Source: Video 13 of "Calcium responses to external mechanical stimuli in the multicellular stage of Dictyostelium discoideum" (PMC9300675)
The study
The authors film cytosolic calcium with fluorescent sensors as starved Dictyostelium amoebae gather and form multicellular bodies, including migrating slugs, and test how slugs respond to mechanical stimuli.

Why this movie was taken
It is a local stimulation test, in which the tip (anterior) region of a slug is pricked with a fine glass micropipette (1 µm tip) moved by hand with a micromanipulator. The cells express the calcium sensor GCaMP6s (green, brighter when calcium rises); no mutation is stated for this slug, so it is presumably wild type (AX2). The slug lies on agar under liquid paraffin. Left: DIC. Right: GCaMP6s, epifluorescence. The anterior faces the top. The printed clock runs from 00:00 to 20:00, apparently min:s, or about 20 s per frame over 61 frames; the legend instead says 15 s, so the exact interval is unsure. The time of pricking is not stated. Scale bar 50 µm.

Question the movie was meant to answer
Does calcium in the slug change when its tip is pricked, and if so, when and where?

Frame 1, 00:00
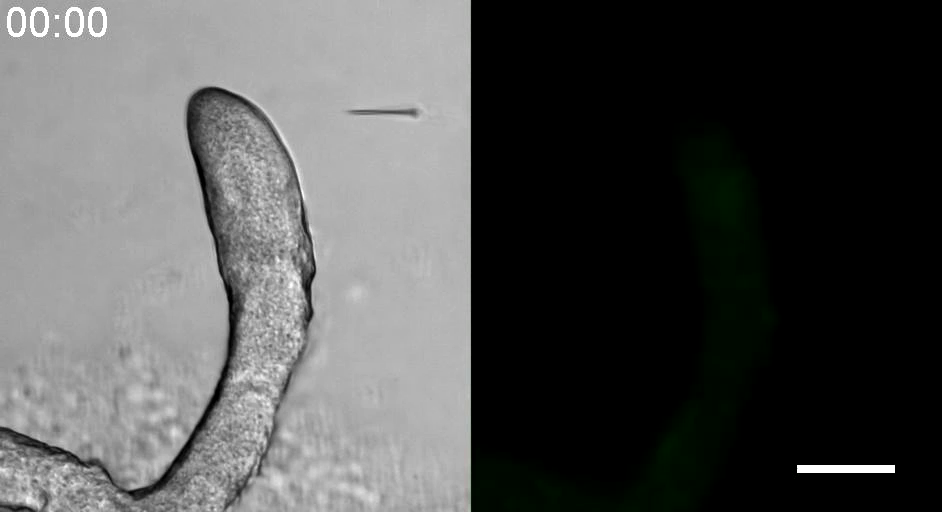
The slug is a migrating body built by starved Dictyostelium amoebae that stay separate cells but crawl together inside a shared sheath of cellulose and protein. From other work, prestalk cells fill roughly the front fifth and prespore cells most of the rest. The tip acts as organizer, but how it directs movement is disputed: one study saw cAMP waves run back from slug tips (PMC6478855), while another found that cAMP oscillations disappear by the slug stage (PMC6345914). Each cell normally keeps cytosolic calcium low by pumping it out or into stores, so opening channels in the plasma membrane or in stores can raise it quickly. GCaMP6s reports that rise. The prick asks whether tip cells turn local deformation or damage into a calcium signal, and whether neighbours pass it down the body.

Here the slug is still unstimulated: the pipette point sits about 40 µm to the side of the tip, which has a smooth, unbroken outline. Calcium is near rest along the whole body, with GCaMP6s barely above background. The anterior is slightly brighter than the middle, which could mean somewhat higher calcium in prestalk cells, but sensor level, tissue thickness or focus could produce the same difference. No bright cells or wave front stand out, though one frame cannot exclude slow or weak spontaneous activity. This is the baseline against which to judge the prick.

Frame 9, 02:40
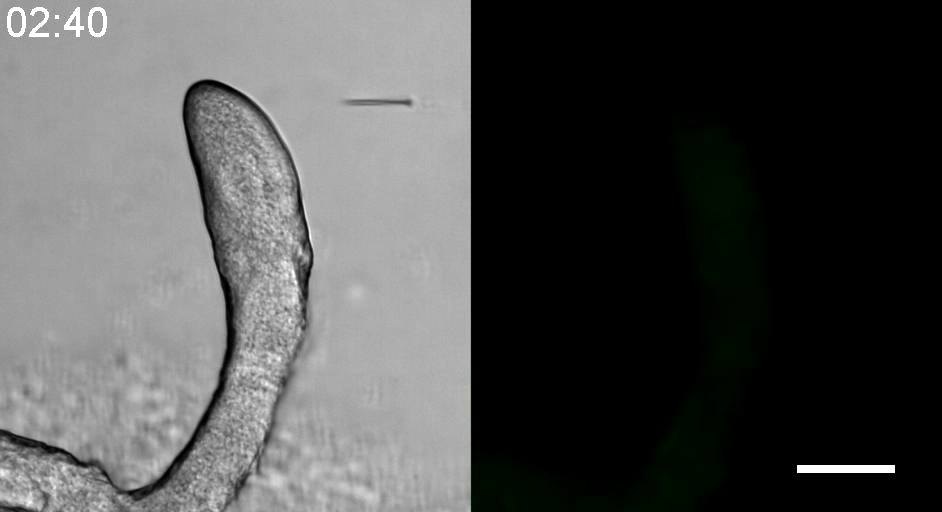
The slug is still unstimulated, and its body shows no calcium wave, but single cells can flicker: at 00:20 a GCaMP6s spot about one cell wide lights up at one flank, more than 100 µm behind the tip, and is gone by 01:00 without spreading. One or two fainter patches come and go nearby. Such isolated events with no stimulus set the level of spontaneous activity here.

Meanwhile the tip creeps forward about 4 µm in 2 min 40 s, or 1.5 µm/min, while the agar stays fixed. Tissue texture 50 to 150 µm behind it moves forward at a similar 1.5 to 1.8 µm/min, so the cells advance as a body. That is well below the roughly 10 µm/min or more usually quoted for freely migrating slugs, so their collective push is probably weak or poorly anchored here. Behind the anterior, the boundary between the two tissue textures becomes more oblique and one flank bulge flattens, probably as cells rearrange beneath the flexible sheath.

GCaMP6s dims gradually along the body, most clearly in the anterior, which loses much of its earlier advantage over the middle. Cytosolic calcium may be settling slightly as pumps clear it, but photobleaching or a focus change could look the same. The pipette remains about 40 µm from the intact tip.

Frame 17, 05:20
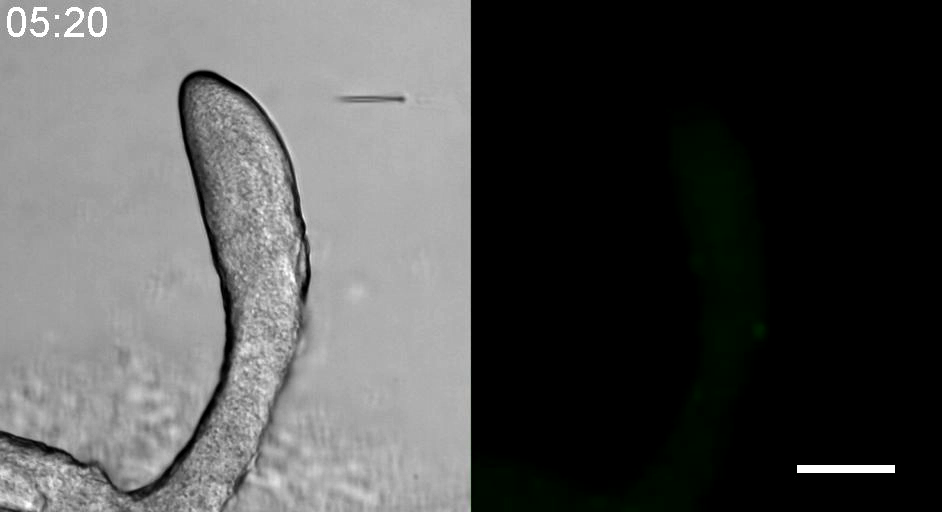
One cell, or a very small group, on the slug's pipette-side flank raises its calcium much more clearly and for longer than the earlier flicker. A GCaMP6s spot about 5 to 6 µm across, roughly one amoeba wide, appears around 04:00 some 130 µm behind the tip, near the rear of the flattening flank bulge. It brightens, drifts a few micrometres forward with the tissue and is still lit at 05:20, without visibly spreading to its neighbours. From about 04:40 a fainter spot on the opposite flank and a dim patch beside it, nearer the tip, also rise a little, and a faint one shows further back. The pipette remains about 40 µm from an intact tip, so the prick cannot be the cause.

Staying high for more than a minute is long for a brief calcium pulse. The bright cell probably has a sustained leak or repeated release, perhaps because it is strained or damaged as tissue shifts there, though a spontaneously active cell is also possible. The absence of spread suggests that one active cell is not enough to start a relay here.

The tip advances about 4 to 5 µm, slightly faster than before but still slow, and its cells show no transient.

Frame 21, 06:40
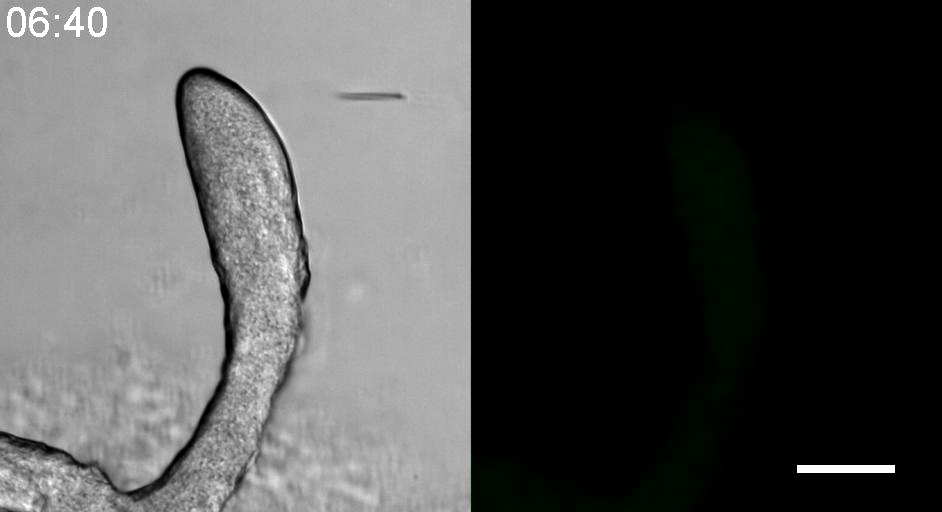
The active flank cell returns to rest while the slug around it stays quiet. Its GCaMP6s signal is still clear at 05:40, weak by 06:00 and essentially lost in the background by 06:20. With onset near 04:00, the episode lasted about two minutes. The cell probably closed its calcium entry or release routes, letting pumps and stores clear the ion. This recovery weakens my earlier idea of a sustained leak or serious damage, although sensor loss from a dying cell or movement out of focus could also dim the spot. No neighbour lights up afterwards, so the event ends without a visible relay.

The pocket beneath the loose surface on the flank narrows, perhaps as cells shift against the sheath. The tip gains about 2 µm in 80 s. The pipette drifts slightly too, but the agar stays fixed and tissue throughout the visible body moves forward at about 1.0 to 1.8 µm/min, so this is real advance at the same slow pace. The pipette remains clear of the intact tip, and the prestalk region shows no calcium rise: still a pre-prick baseline.

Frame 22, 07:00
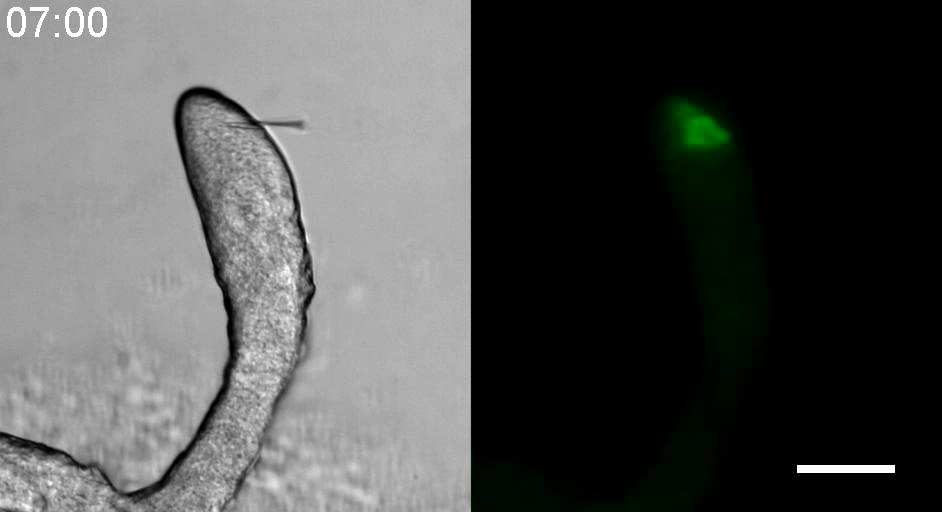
The prick has now reached the tip, and prestalk-region cells answer with a strong calcium rise. The pipette point lies about 12 µm inside the slug's outline, although DIC alone cannot show whether it pierces cells or presses on them. GCaMP6s jumps from near rest in a zone roughly 25 to 30 µm across, brightest beside the entry site and reaching toward the apex. That spans several cell widths, so cells beyond the 1 µm point respond too, unlike the isolated flank cell earlier. Strain could reach them directly, or a signal could pass between cells; one frame within 20 s cannot separate these.

Calcium probably enters through the plasma membrane or its tears, with store release added: in other slugs, mechanical responses draw on both sources and depend little on Piezo homologs (PMC11274586).

The slug is also pushed back along its axis while the agar stays still: the tip by about 10 µm, tissue 100 µm behind it by about 6 µm, and tissue 180 µm back by about 2 µm. The pipette therefore probably compresses the whole visible body, though active contraction could add to this. Because calcium is high only near the entry site, modest strain alone does not seem to trigger cells at once.

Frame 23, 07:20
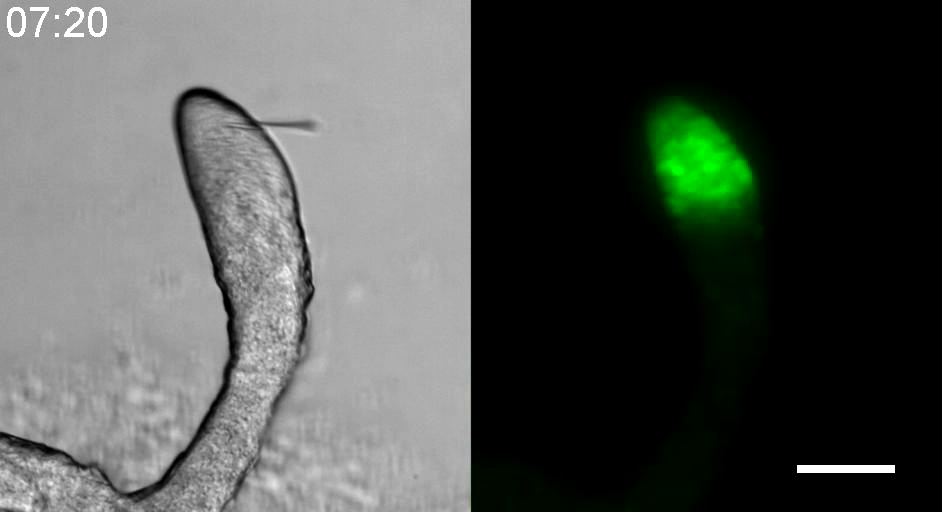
The calcium response is spreading backward from the prick through the slug's anterior, recruiting cells the pipette does not touch. GCaMP6s now marks the full width of the anterior and reaches about 60 µm behind the apex. Its rear edge has moved back 30 to 40 µm in one frame, an average of about 1.5 to 2.5 µm/s at 15 to 20 s per frame. The brightest cells lie 20 to 40 µm behind the entry site, while the apex is dimmer, so the peak has moved away from the wound.

The outline and the displaced tissue hold their new positions, which favours a passed signal over direct strain for these later cells. However, the tissue texture in the tip is smeared sideways in this frame but not further back, so the pipette or the tip was probably still moving, and renewed strain remains possible. Dictyostelium is not known to have gap junctions, so the messenger is probably extracellular. ATP is one candidate, since it makes amoebae take up calcium quickly (PMC5312093); cAMP is another. Store release could add to the rise.

The body behind stays near rest, so this frame cannot show whether the front is still advancing. Forward movement of tissue 50 to 75 µm behind the apex has almost stopped.

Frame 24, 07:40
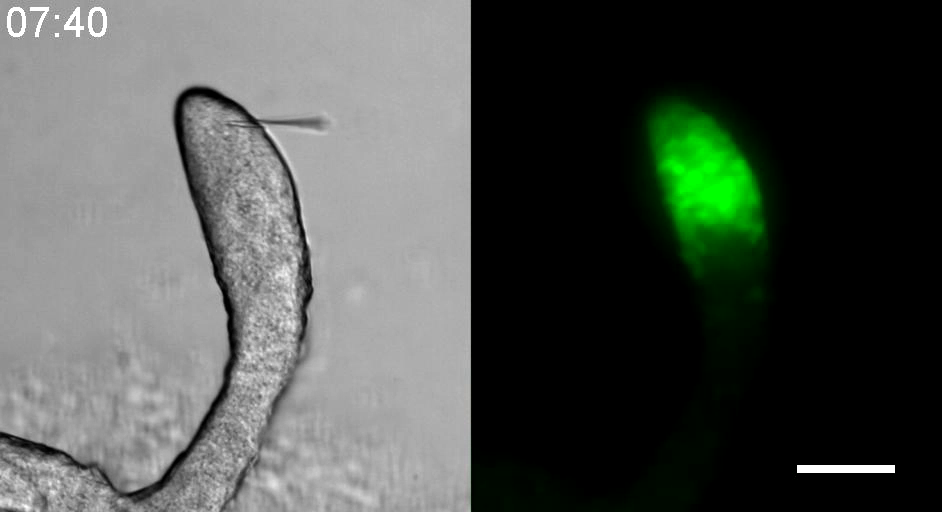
The calcium response is still recruiting cells further back, but more slowly. GCaMP6s advances about 13 to 18 µm along the midline and about 20 µm nearer the flanks, so the midline front has slowed to roughly 0.7 to 1.2 µm/s. The flank edges were behind at 07:20 and now catch up, which flattens the front except for a thin streak of cells along the far flank that runs ahead. The brightest cells shift about 12 µm rearward while the apex dims further.

Continued recruitment while the outline stays fixed and the pipette barely moves, if anything withdrawing slightly, strengthens the case for a passed signal. Slowing suggests that the messenger weakens with distance or that cells further back are less excitable. The leading cells are dimmer than those behind them, which fits early rise or partial response. Apical dimming suggests that pumps and stores are starting to clear calcium there even with the pipette inside.

A faint spot appears ahead of the front on the pipette-side flank, about 100 µm behind the tip. It lies some 25 to 30 µm nearer the tip than the cell active before the prick, so it is probably a different cell. The rest of the body stays near rest.

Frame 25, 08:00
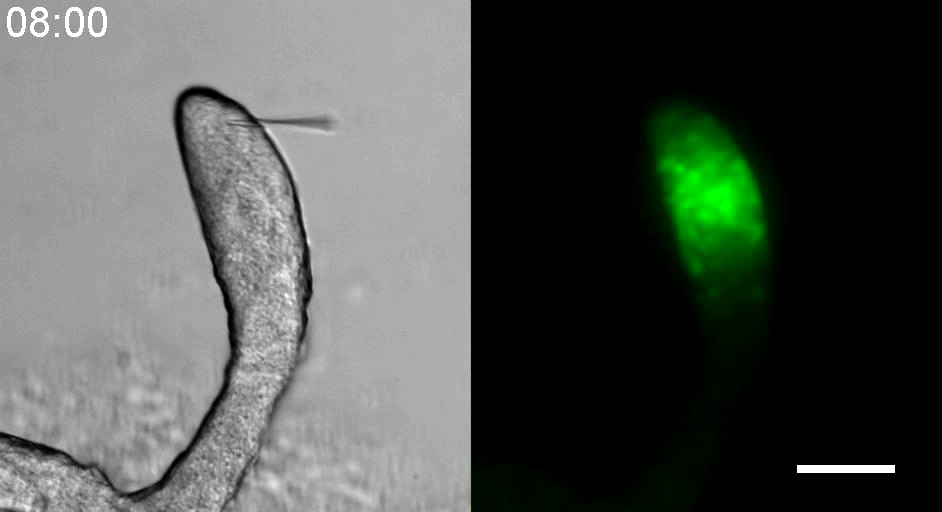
The calcium response is now clearing from the front while its rear edge slows, so recovery is beginning to overtake recruitment. GCaMP6s dims further at the apex, and the front of the bright zone retreats about 8 µm. The peak moves back only about 4 µm and weakens. Calcium removal by pumps and stores probably now exceeds entry or release in the first responders, even with the pipette still inside.

The rear front gains roughly 5 to 15 µm across the width, or about 0.3 to 0.8 µm/s, with a dim rise beyond it, and a cell at one leading edge brightens in place. Midline and flanks now end at similar distances, so the uneven advance was a timing difference rather than a block in the middle. Slowing fits a messenger that dilutes or is degraded, or less excitable cells further back, perhaps near the prespore region.

About 100 µm behind the tip, the faint flank spot persists and a second appears toward the midline. These could be sensitive cells responding ahead of the front, or independent activity.

Tissue in the front 75 µm or so still shows little forward movement, while tissue 115 to 150 µm back keeps moving forward at about 1 to 1.5 µm/min, so cells behind are pressing up against a stalled anterior.

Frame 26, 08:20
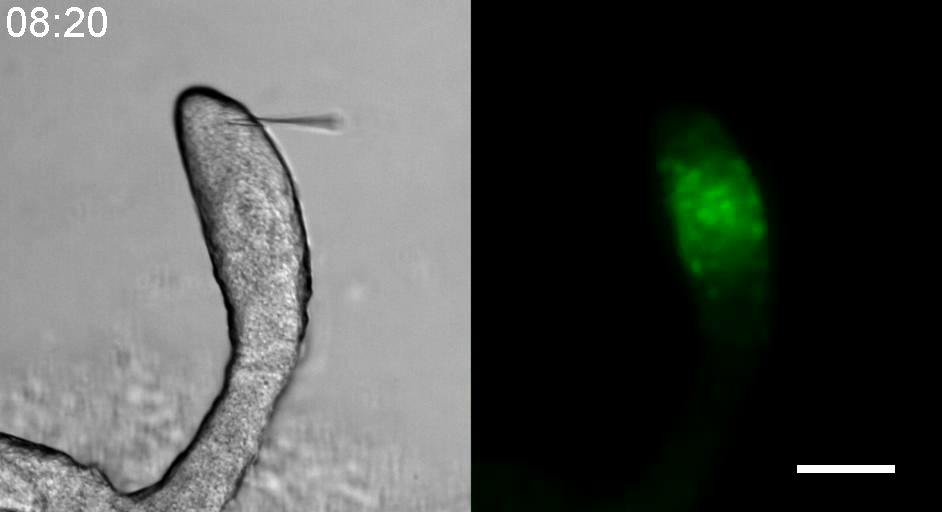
Calcium clearance now dominates throughout the responding anterior, not just in the first cells to respond. GCaMP6s falls across the whole bright zone. The apex beside the pipette has lost about four fifths of its peak signal but is still several times brighter than at rest, about 80 s after the response was first seen. The brightest region shifts back only about 8 µm while losing much of its intensity. The individually bright cells on both flanks keep their places, so the signal is mostly fading where it stands rather than travelling on as a full-strength pulse.

The pipette point remains inside the slug, so its presence alone does not keep calcium high. The entry or release routes have probably closed or adapted and any torn membranes resealed, while pumps and stores remove the ion. The loss is too abrupt for the slow bleaching possible before the prick.

The main front stops, with only a slight rise in the tissue beyond it, 110 to 125 µm behind the tip. Of the two faint spots about 100 µm behind the tip, the flank one has almost vanished and the other weakly persists. The slug's outline is unchanged, with no visible contraction accompanying recovery.

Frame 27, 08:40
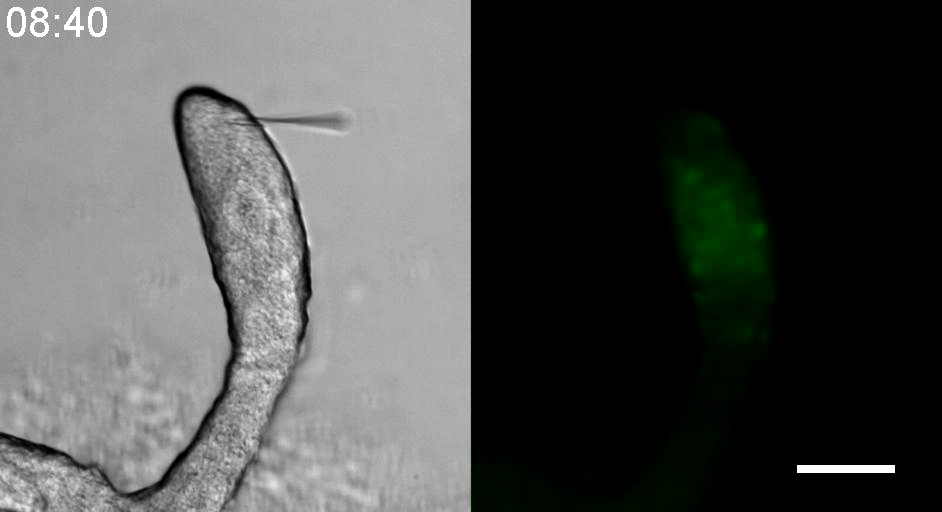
Calcium removal continues across the responding anterior, leaving a weak residue about 100 s after the response was first seen. GCaMP6s falls by well over half in the former bright zone, while its rear boundary stays about 85 to 90 µm behind the apex. The strong response therefore ends in place: the first responders clear first, which makes the remaining signal seem to sit further back.

Cells do not recover in step. One near the pipette-side flank, and another on the opposite flank, hold their positions and now stand out because their neighbours have dimmed more. They may have started later or pump calcium more slowly.

Behind the boundary, scattered cells about 105 to 125 µm from the apex are still rising while the anterior fades, to roughly twice their resting signal, and tissue further back stays at rest. They cannot be scattered light from the bright zone, because that zone is dimming. They are probably late, partial responders at the fringe of the wave, too weak and patchy to form a second relay, though unrelated activity is possible. The pipette point is still inside the unchanged outline, so sustained contact is not re-triggering the tip.

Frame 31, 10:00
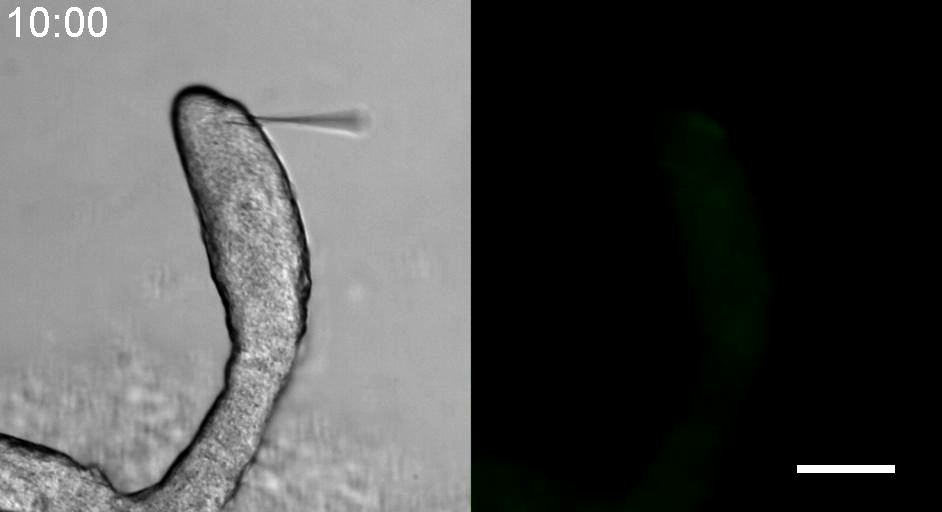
The slug's anterior has finished clearing its calcium and is back near rest about 140 s after the response was first seen. GCaMP6s falls steeply by 09:00, loses most of what is left by 09:20, then barely changes. This fast-then-flat course fits pumps and stores restoring resting calcium, and it argues against lasting membrane leaks across the tissue. The lingering cell on the pipette-side flank is lost by 09:00, while spots on the opposite flank fade by about 09:20, so those cells were slow or late rather than permanently damaged.

A crescent at the apex, on the pricked side, stays at about twice its pre-prick signal and fades only slowly through 10:00. No such crescent was visible before the prick, so cells near the wound probably keep a small residual elevation, though focus there could have changed.

Forward movement in the anterior remains stalled: since the prick, tissue 50 to 75 µm behind the apex has hardly moved for about three minutes, against 1.5 µm/min before, while tissue 115 to 150 µm back keeps advancing at roughly 1 to 1.5 µm/min. The calcium rise may have paused these cells, but the pipette holding the tip could do the same. Calcium recovery has not yet brought renewed migration, and no second response follows although the pipette point remains inside.

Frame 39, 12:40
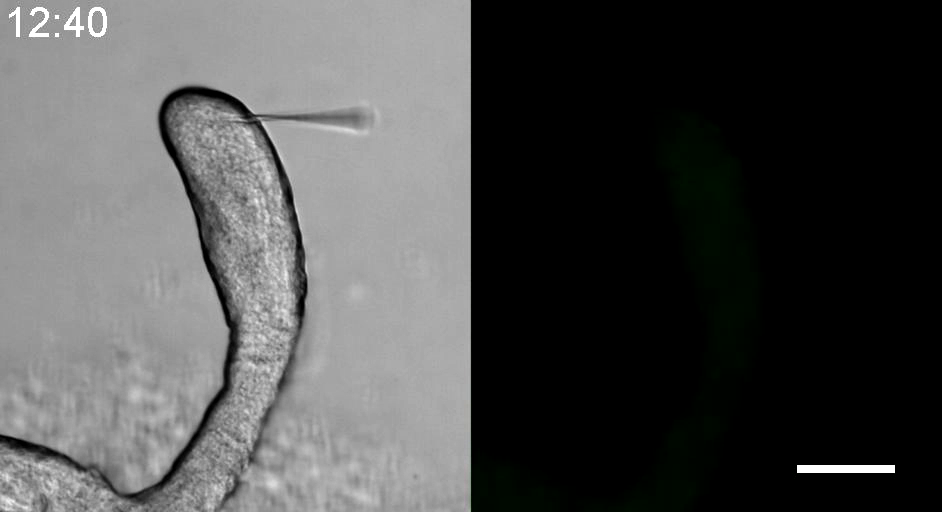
The slug's cells resume their forward movement and fill out a broader, blunter tip instead of extending it, while calcium stays low. From about 10:00, tissue 50 to 110 µm behind the apex moves forward again at roughly 1 to 2 µm/min, at least as fast as before the prick, yet the apex gains no ground. At the level of the pipette the anterior widens by about 7 to 8 µm, slowly at first and faster after 11:00. Almost all of this comes from the far flank, which bulges about 6 µm away from the needle, while the dent between apex and entry point smooths out. Cells arriving from behind are therefore accumulating in a tip held by the pipette, though a slight roll of the body could contribute. A whorled texture about 60 µm behind the apex gives way to lengthwise streaks along the pipette-side flank, which fits cells rearranging inside.

The apical GCaMP6s crescent is largely gone by 11:00, fading more than the body. That supports a small residual calcium elevation near the wound, although focus could have changed with the shape. A weak patch 100 to 125 µm behind the tip brightens a little around 10:20 and fades by 11:00. The wider, slow dimming fits bleaching. With no new wave, this reshaping needs no large calcium rise.

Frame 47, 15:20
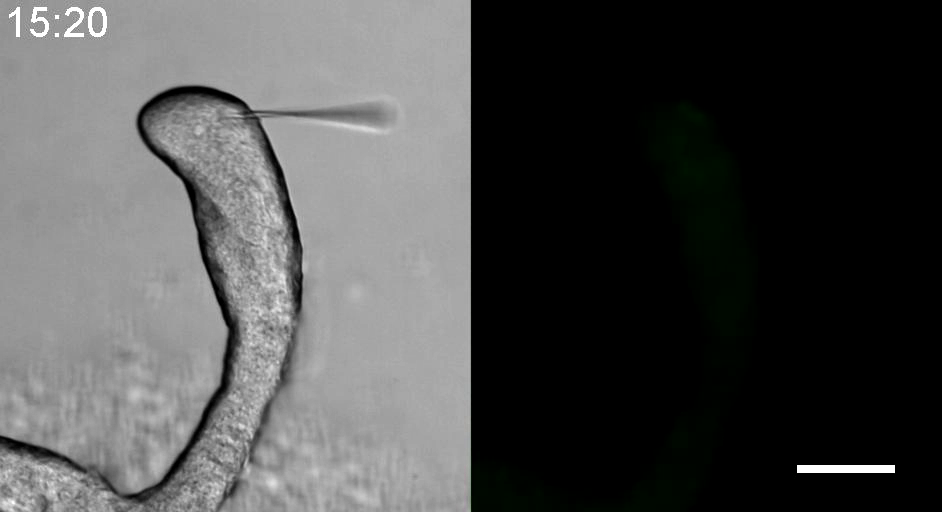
The slug is steering its front away from the pipette, as cells push the far side of the tip sideways into a rounded lobe. That flank moves out steadily by about 11 µm, or roughly 4 µm/min, while the apex gains no ground and the flank behind the lobe becomes concave. Tissue behind keeps moving forward at about 1.3 to 1.6 µm/min and the anterior also drifts toward the lobe, so cells are being supplied to it. The broadening I described as accumulation in a held tip now looks like the start of this turn. Prestalk cells have probably redirected their crawling around an obstacle, although passive pushing or rolling could contribute. A dark fold deepens along the concave flank, consistent with tissue shifting beneath the sheath.

Calcium stays low through most of the turn, with no wave. From about 14:40 GCaMP6s rises slightly at the pricked side of the apex and inside the anterior near the lobe, against the bleaching trend, and at 15:20 a small apical crescent stands out at the place where one lingered after the prick. The average over the anterior hardly changes. The pipette shaft has drifted outward and the surface is angled at the entry site, so renewed strain could be triggering a few cells, but a focus change could also contribute.

